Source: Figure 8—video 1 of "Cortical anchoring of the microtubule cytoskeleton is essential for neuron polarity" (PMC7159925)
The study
The authors use C. elegans to ask how microtubules are organised in axons and dendrites, and what three proteins do in this: UNC-44 (Ankyrin, membrane-associated), UNC-119, and UNC-33 (CRMP, microtubule-binding).

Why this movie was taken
It tests an artificial link between two of these proteins at the level of the whole animal. The short isoform UNC-33S, which does not bind UNC-119, is fused to a GFP nanobody (vhhGFP) and expressed in all neurons (Prab-3 promoter), so that it can bind GFP-tagged UNC-44 in unc-44::gfp knock-in animals. Three labelled panels, left to right: "wild type" (the unc-44::gfp knock-in); unc-119(ed3), an early-stop mutant; and unc-119(ed3) with vhhGFP::UNC-33S. Whether the middle panel also carries unc-44::gfp is not stated for the movie. Greyscale views of freely behaving worms on culture plates, apparently transmitted light; locomotion was imaged on a ZEISS Axio Zoom.V16. No fluorescence is shown. Frame interval, playback speed and scale are not given; no clock is printed.

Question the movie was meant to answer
How do animals of the three genotypes move, and does expressing vhhGFP::UNC-33S in neurons change the movement of unc-119 mutants?

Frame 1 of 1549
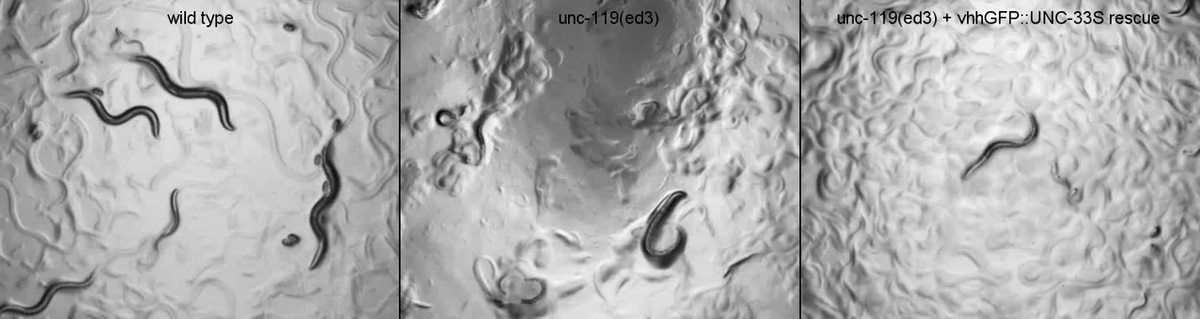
C. elegans crawls by sending a wave of bending along its body: motor neurons excite muscle on one side while inhibitory neurons relax the other. Those neurons need long axons and dendrites whose microtubules are correctly oriented and held in place, because motors use them to carry synaptic and receptor cargo. Ankyrin UNC-44 at the membrane, UNC-119 and the microtubule-binding CRMP UNC-33 are thought to form that anchor. The experiment removes UNC-119, then asks whether a nanobody tying UNC-33S directly to UNC-44::GFP can replace it, with movement as the readout of the whole nervous system.

A single frame gives posture, not speed. The wild-type worms hold smooth, alternating bends, and sinuous grooves in the bacterial lawn record earlier crawling. The unc-119 animal is folded into a hook with one deep bend, as expected if dorsal and ventral muscles are poorly coordinated, though a normal worm also folds like this during a turn. The worm expressing vhhGFP::UNC-33S holds a shallow S, on a lawn densely covered with tracks. Worms evidently travelled there, but which ones is unknown. It is also slimmer than the mutant, possibly younger, so size should not be read as a genotype effect.

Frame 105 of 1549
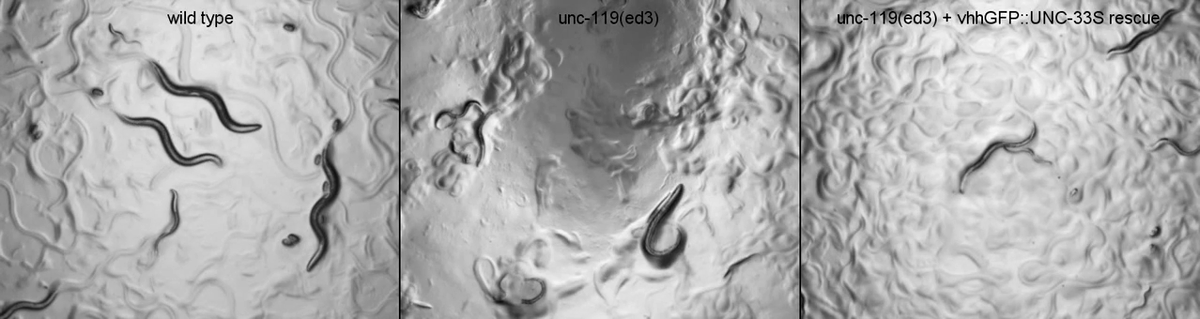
Wild-type worms turn neural output into forward travel. In the two crawlers at the centre of their panel, each bend made at the leading end passes back along the body while the tail follows the same path, so each wave pushes the animal forward. The smaller of these crawlers is faster; another adult stays nearly still, so even normal worms pause.

The large unc-119 mutant does not travel. Its free tip, probably the head, swings and briefly hooks, but the deep bend stays put. Its muscles can therefore contract; what seems to fail is passing the bend along the body, perhaps because motor neurons with disorganised microtubules are poorly wired or supplied. A smaller mutant does slide, but only around its own curl: its leading end arches over and down by roughly a third of its length, so some wave survives while direction is lost.

With vhhGFP::UNC-33S, the central worm only creeps and a thin larva crawls up against it, but two others enter the field, one advancing steadily in a sinuous posture. Some animals carrying the link can thus crawl, an early sign of restored movement, though the resting worm shows that it varies.

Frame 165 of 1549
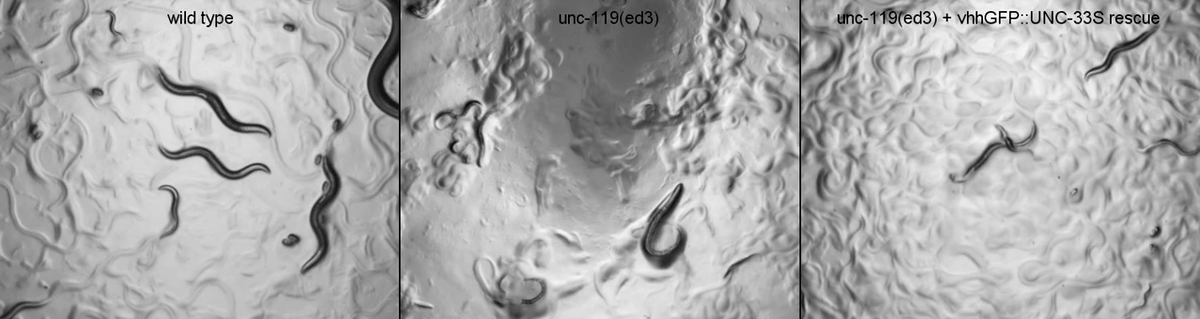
Wild-type worms keep renewing their travelling wave from the front. In the smaller central crawler, the leading end bends one way and then swings to the other side while the earlier bend passes backward and the body advances, so alternating muscle activation is being passed along the motor circuit. Its larger neighbour makes much less headway, and a large adult pushes into the field from the edge. Speed thus varies even with an intact UNC-119 link.

The large unc-119 mutant keeps its hook and position almost unchanged. Because wild-type worms also pause, this short stillness is weak evidence alone, but it extends the earlier failure to travel.

With vhhGFP::UNC-33S, the worm at the upper edge moves further in, its leading end making a new bend as more of its sinuous body follows. This supports restored wave propagation, probably through better-organised neuronal microtubules, which are not visible here. The central worm mostly shifts its ends while the thin larva that reached it crawls across its middle, so the dark crossing there is a second animal and not a bend of its own body.

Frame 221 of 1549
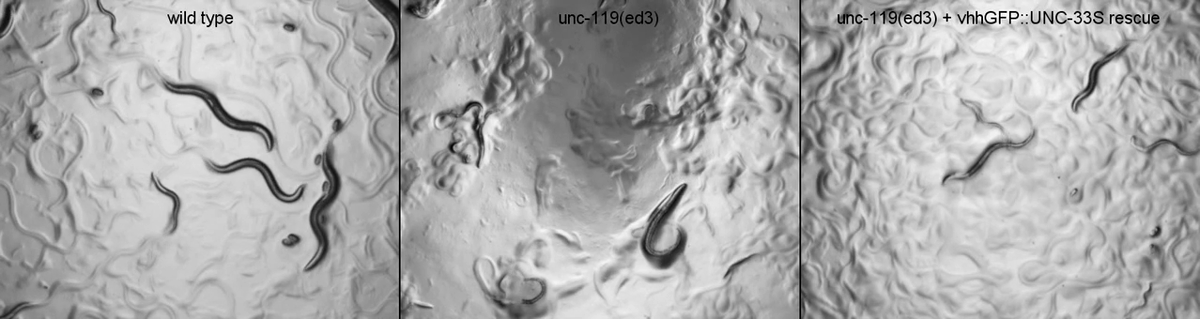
Wild-type motor circuits complete another alternation. The smaller central crawler deepens a bend to one side, then flexes its leading end the other way, while the first bend passes backward and the body moves ahead. Its larger neighbour flexes its tip with little progress. The large adult at the edge slides out along its own curved path, leaving a fresh groove: each body segment follows the one before, so thrust is gained with little sideways slip.

The large unc-119 mutant still holds its hook. The smaller one slides on around its tight path until the loop its rear occupied is an empty groove. Its bends do pass along the body, but they all curl it back into the same patch, so it circles instead of going anywhere.

With vhhGFP::UNC-33S, the upper worm brings its whole body into view, bending its leading end as the rest follows, which strengthens the case for restored propagation. The central worm creeps forward slightly. The thin larva slides off it and moves on; its genotype cannot be judged here.

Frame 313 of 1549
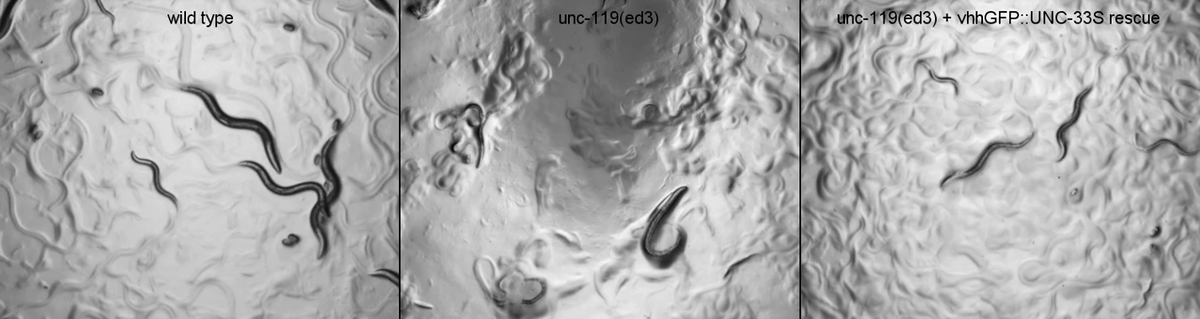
The vhhGFP::UNC-33S worm at the upper edge now gives the clearest evidence of a working locomotor circuit. Its leading end swings from side to side in repeated alternation, each bend is taken up by the body behind, and it advances by well over half its length, leaving a fresh groove behind its tail. The small, thin worm also crawls away in a sinuous wave, but its genotype remains uncertain. The central worm swings only its tip while its body stays put, so head and body movement can be uncoupled here, as in a normal pause.

In the wild type, the larger central crawler now progresses, and the smaller one meets the adult beside it and slides against it, its leading end becoming hard to separate. The juvenile also travels. Movement thus alternates between crawling and dwelling.

The large unc-119 mutant still keeps its hook, and the smaller one stays coiled in its patch. The mutants' continued lack of travel makes a brief pause less likely, though only a few animals are visible.

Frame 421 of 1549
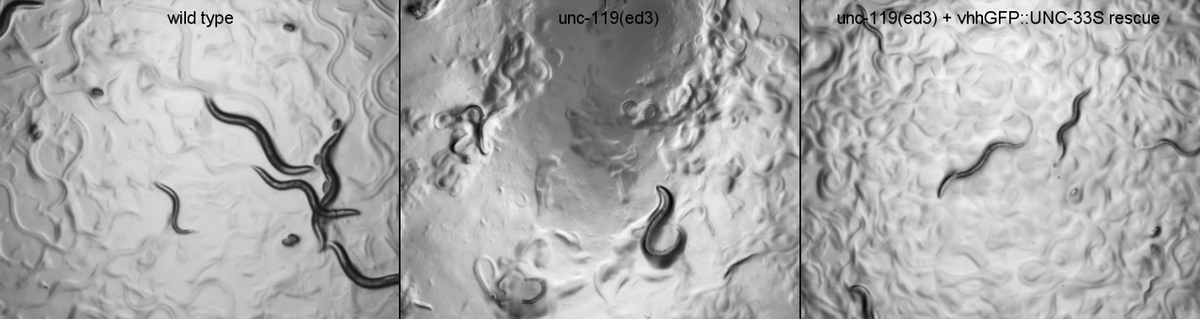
Wild-type motor circuits keep driving travel despite contact with another animal. The smaller central crawler pushes its leading end past the resting adult, flexes it to one side and then straightens it, while the body follows; contact did not trigger an obvious long reversal. The larger crawler swings its leading end toward the same adult and advances slowly. Another adult enters from the edge, its bend deepening and then passing back as it approaches. The juvenile, away from any contact, stops and backs up tail-first by about half its length along its old path, a reversal without visible cause.

The large unc-119 mutant swings its free tip and bends it, but the deep hook behind does not move along. This repeats the earlier dissociation: muscle contracts locally, while the wave fails to spread.

With vhhGFP::UNC-33S, the worm that had crawled best advances by about a quarter of its length, then slides back by as much, both ends following its own curves. Its circuit can thus switch to backward travel, as the juvenile's does. The central worm hardly moves, the thin larva crawls out, and another worm enters at the lower edge.

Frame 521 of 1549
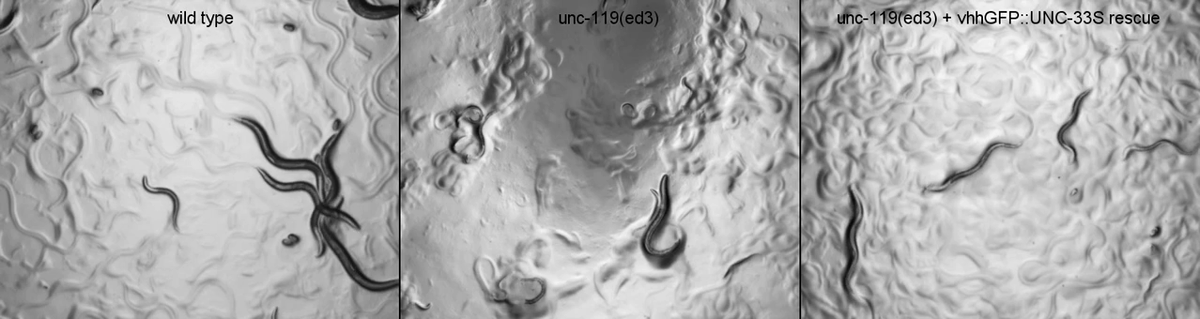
A vhhGFP::UNC-33S worm now passes a full locomotor wave along its body. The animal entering at the lower edge advances steadily by almost a body length, and its bends pass backward as it goes. As a second clear crawler, it makes it less likely that the first was an exception, and fits the idea that linking UNC-33S to Ankyrin can bypass UNC-119. The first crawler ends its reversal, hooks its head aside and eases forward again. The central worm creeps only slightly.

The large unc-119 mutant straightens its free tip, hooks it and straightens it again while the deep bend stays in place. A thin, probably larval worm pressed along its flank lifts one end free. Among the small mutants, which overlap, one end hooks out and back while another winds inside its loop. They contract muscle, but none leaves its place.

Wild-type worms keep steering after contact: the larger crawler reaches the resting adult, bends its leading end sharply and slides along its side. The entering adult pushes into the same group, while the smaller crawler slows and mostly flexes its front. Crowding may limit progress here, so slowing is not a motor defect. The juvenile, its reversal over, hooks its head aside and begins forward travel on a new heading.

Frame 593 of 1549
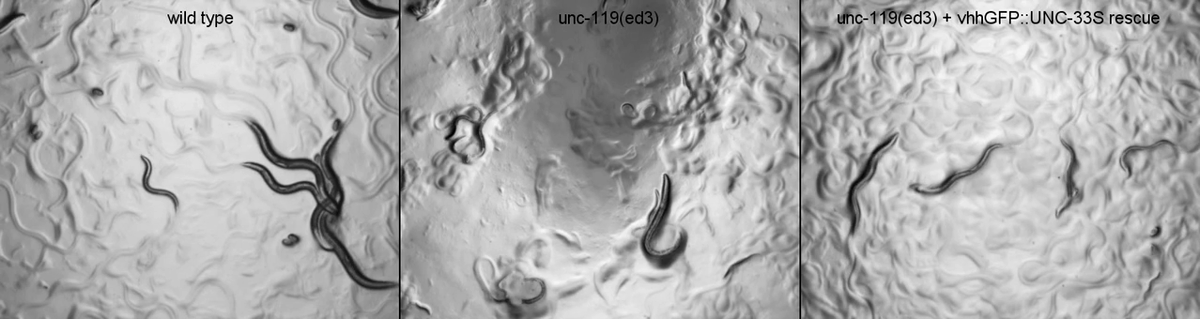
Two vhhGFP::UNC-33S worms now crawl at once, so their motor circuits can restart travel after dwelling or reversing. The worm that entered at the lower edge swings its leading end to one side, partly back and out again. The body behind follows these bends along one curved path, carrying the animal over half its length and leaving a groove behind its tail. The worm that had backed up near the upper edge resumes forward progress by about two-thirds of its length. This strengthens the view that its halt was a normal change of state rather than failed rescue. The central worm creeps forward, flexing its tip.

The large unc-119 mutant again straightens its free tip, and its tail, drawn slightly forward a moment before, slips back, so it gains nothing. In the smaller one the leading end pushes down one side of its coil and the body follows, emptying the arch it had occupied. This is slow threading around its own circle, not travel.

In the wild type, the juvenile advances modestly. One crawler in the cluster seems to back up, its tail shifting outward while the end beyond the adult disappears. This is probably a short touch-evoked reversal, though overlap hides its head.

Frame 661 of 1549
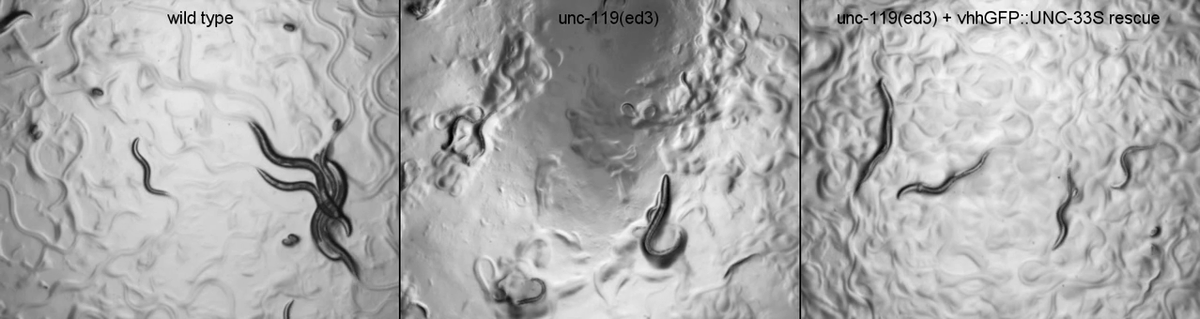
Several vhhGFP::UNC-33S worms sustain forward crawling, so activation is passing repeatedly along their motor circuits. The worm that entered from the lower edge swings its leading end to one side, reverses the bend and then repeats a smaller swing. The first bend moves backward relative to its body as it advances about half a body length, leaving its old path behind its tail. The worm that resumed near the upper edge covers somewhat less, about two-fifths of its length, and a smaller neighbour also advances. Even the central worm creeps forward as its tip curls, its tail following. Movement is thus shared by several animals, though their speeds differ.

The large unc-119 mutant stays anchored in its deep hook. The smaller one keeps threading around its coil, its leading end reaching the far side, but remains within its patch.

In the wild type, the juvenile moves slowly forward. In the cluster, the body that had slid outward is drawn back in, consistent with forward crawling resuming after a short reversal, although overlapping bodies still hide which end leads.

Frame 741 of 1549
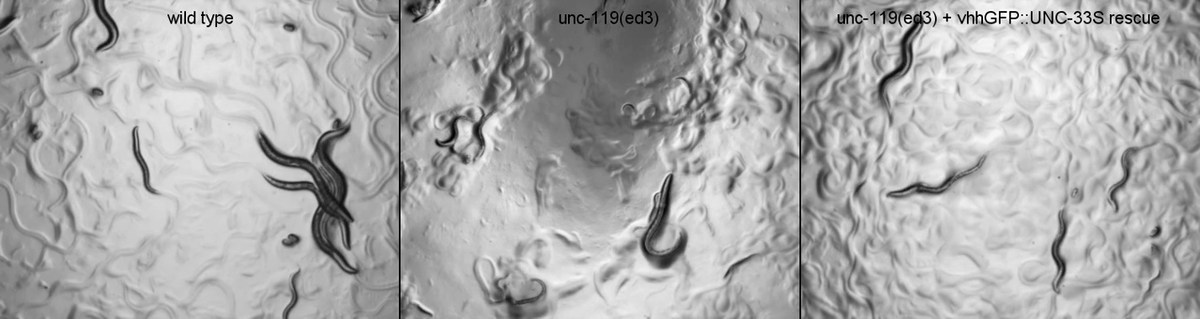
The vhhGFP::UNC-33S worm that entered from the lower edge now completes a full crawling cycle and is leaving past the upper edge. Its leading end hooks to one side, deepens the bend, then swings back the other way. The first bend stays nearly fixed on the lawn while the body slides through it, so it shifts toward the tail and becomes thrust. This is the step the large unc-119 mutant has not shown, and the artificial UNC-33S–UNC-44 link probably restores it by re-anchoring neuronal microtubules, though movement alone cannot show that. A second worm advances about half a body length and its smaller neighbour moves less; the central one uncurls its tip and only creeps.

The large unc-119 mutant keeps its hook. The smaller one pushes an end out of its coil and folds it back, flexing without leaving its patch.

In the wild type, one adult crawls in from the upper edge and a smaller worm comes in from below, while the clustered adults mostly shift against each other.

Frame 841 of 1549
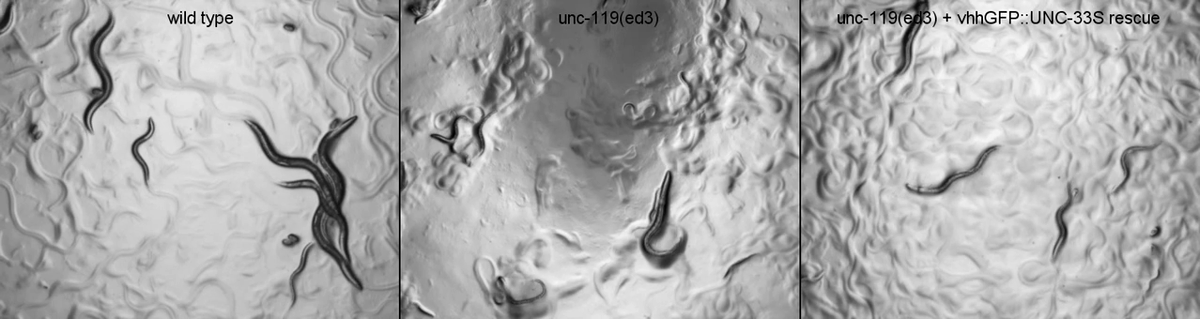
Three vhhGFP::UNC-33S worms reverse almost together, so the restored circuit can run its wave backward. The worm beside the central one, which had just been crawling head-first, flexes its head and then slides back along its own path by about a third of its length. The central worm backs up by nearly a fifth of its length and the smaller neighbour withdraws its head. In other work a tap on the plate makes worms back up briefly [PMC3750945], so a shared vibration is possible, though none is recorded and coincidence remains an option. The worm at the upper edge keeps leaving, more slowly.

The large unc-119 mutant begins to draw its tail a short way along its hook while its free tip barely advances, and the smaller one moves an end without leaving its patch.

In the wild type, the adult entering from the upper edge swings its leading end one way and then the other, its bends nearly fixed on the lawn as the body threads through them. The juvenile first holds still, then hooks its tip and swings back the other way; the bend becomes a body curve and its tail starts to follow, so a new wave starts at the front.

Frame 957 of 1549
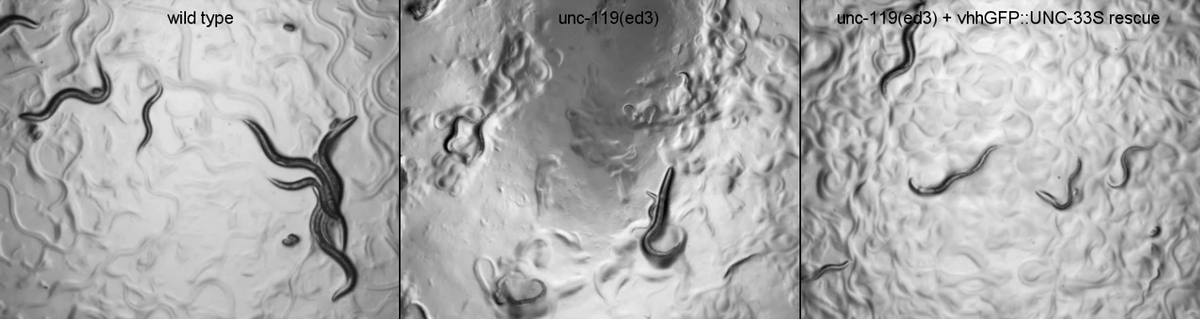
A vhhGFP::UNC-33S worm now ends its reversal and reorients, so its circuit can run the wave both ways and switch between them. The worm beside the central one slides backward by over half its length, bringing its whole retreat to about one body length. Its head then hooks and swings out, folding the body into a deep bend toward a new heading. The worm at the upper edge slides partly back into view, probably also a short reversal. A small one moves in from a corner, and the central worm, its own retreat over, only curls its tip.

A wild-type adult makes a comparable sharp turn but keeps going forward: its head hooks, swings back and out again, and the bend stays on the lawn while the body threads through it. The juvenile now travels, leaving a groove behind its tail.

The large unc-119 mutant still looks hooked, but its tail slides a little further along the hook and its free tip edges ahead, so the body is slowly following its own path. The probable larva still lies beside it. The smaller mutant draws an end back into its coil.

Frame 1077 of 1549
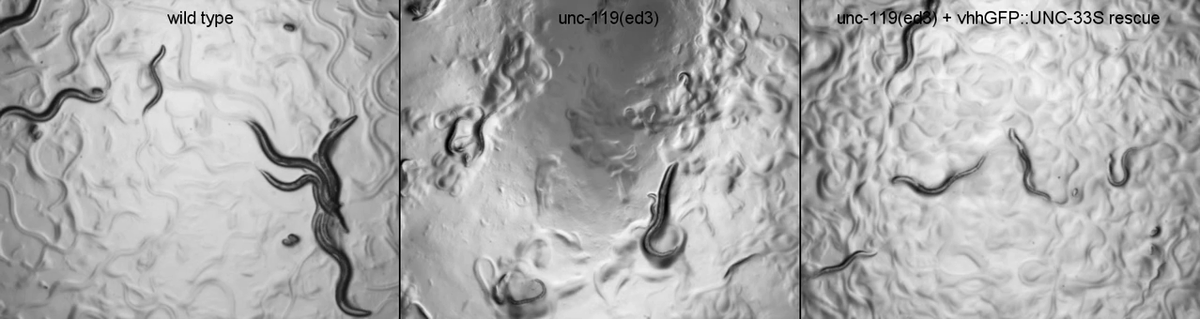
The vhhGFP::UNC-33S worm that reversed now completes the manoeuvre by crawling forward on a new heading. Its head swings over, straightens and pushes ahead, while the sharp body fold opens and moves toward the tail as the body threads through it. Its motor circuit has therefore gone from backward to turning to forward, a sequence that needs command neurons and motor neurons to hand over in order. At the upper edge, another worm moves back out of view, its thin tapered tail trailing, which supports a brief reversal before. The central worm uncurls its tip, bends it the other way and creeps forward, slowly but now with its whole body. A smaller neighbour mainly deepens its bend.

In the wild type, the front of the edge adult passes out of the field and the animal then slows with most of its body still in view. The juvenile advances after a head swing, and one clustered adult slides outward.

The large unc-119 mutant creeps: its free tip gains about a twentieth of its length and its tail leaves a little more of the hook as an empty groove. The smaller one curls its leading end inward and doubles back inside its coil, so it bends and slides but turns in on itself instead of travelling.

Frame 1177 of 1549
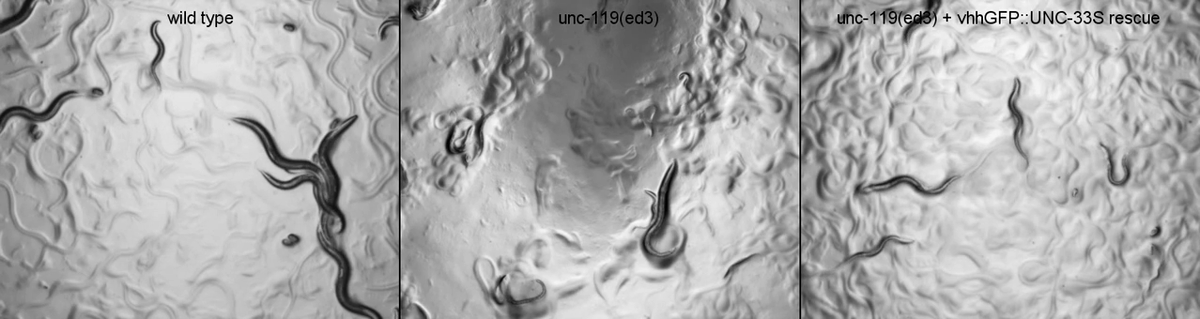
The slowest vhhGFP::UNC-33S worm now shows that it too can crawl properly. The central animal, which had mostly crept or flexed its tip, advances steadily by roughly a third of its length. Its main bend stays nearly fixed on the lawn while the body slides through it, and the tail leaves a fresh groove. Its earlier stillness was therefore at least partly dwelling, not a fixed loss of wave propagation.

The worm that had turned keeps its new heading: its head hooks to one side, swings across and straightens ahead, and these bends pass backward as it travels over half its length. The small animal at the corner crawls fully into view. At the upper edge, a worm slips out and a dark body then reappears, perhaps another brief reversal.

In the wild type, the juvenile advances after a head bend and one clustered adult swings its outer end and slides outward, while the adult at the opposite edge barely moves. The large unc-119 mutant keeps its hook, and the smaller one stays in its patch.

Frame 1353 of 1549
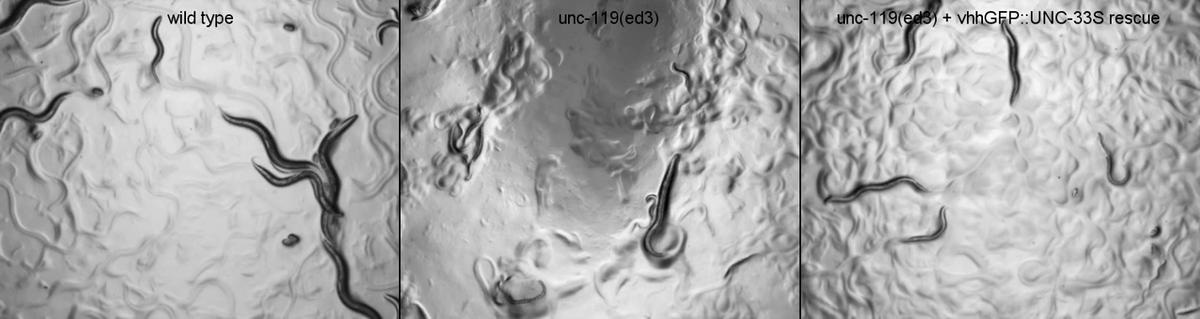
The vhhGFP::UNC-33S animals continue to travel, and their circuits switch direction and heading within this interval. The worm that had turned swings its head slightly from side to side and crawls over half its length to the upper edge, then slows, leaving its old path behind its tail. The other large worm advances steadily by about a third of its length along its own sinuous path. The small animal crawls forward, then bends its leading end sharply aside, starting a turn. Elsewhere at the upper edge, another worm slides in with its thin tapered end first and partly withdraws, probably a short reversal followed by forward crawling.

Wild-type worms are less active: the juvenile stays still, one clustered adult draws in and slides out again, and another animal enters at a corner and retreats. Displacement alone would therefore misrank the genotypes here.

The large unc-119 mutant slides out of much of its hook: its tail draws along the curve by roughly a sixth of its length and the body ahead straightens, leaving an empty groove. Movement along the body's own path is therefore slow rather than absent. The thin probable larva beside it flexes. In the small mutants' patch, one end threads up through the middle of the coil and another pokes out below, without any animal leaving.

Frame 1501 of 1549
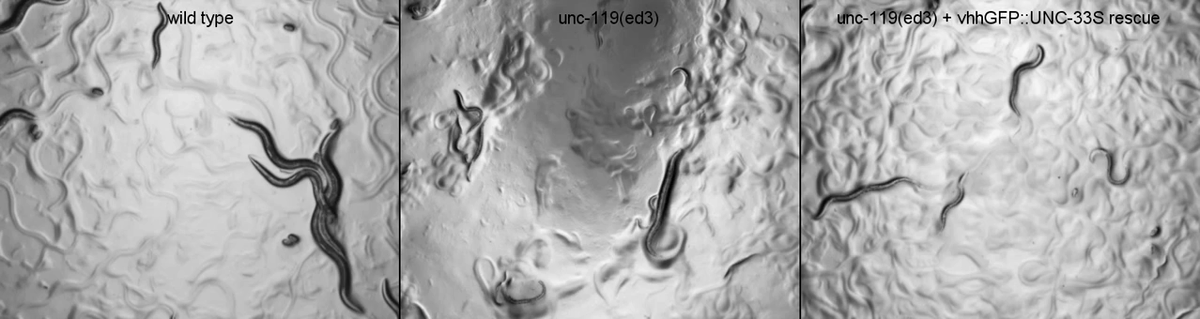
A vhhGFP::UNC-33S worm repeats the full escape-like sequence in one continuous bout: backward travel, turn, forward travel. The animal that had turned earlier and crawled to the upper edge slides tail-first by about half its length, its body following its own curves. It then slows, hooks its head sharply aside and swings it out, and the new bend holds its place on the lawn while the trailing body is pulled forward. The same animal has now done this twice, which points to orderly, repeatable handover between backward and forward circuits. The small worm completes its turn and crawls off on the new heading with alternating head swings, while a large worm advances only slightly and another small one curls its tip in place.

The smaller unc-119 mutant pushes its leading end out past the edge of its patch and opens its coil, its first extension away from it. The large one keeps creeping, its free tip gaining about a twentieth of its length, with only the rearmost part still curved and the probable larva stretched alongside.

In the wild type, the juvenile resumes modest travel, one edge adult slides out, and an adult in the cluster draws inward.

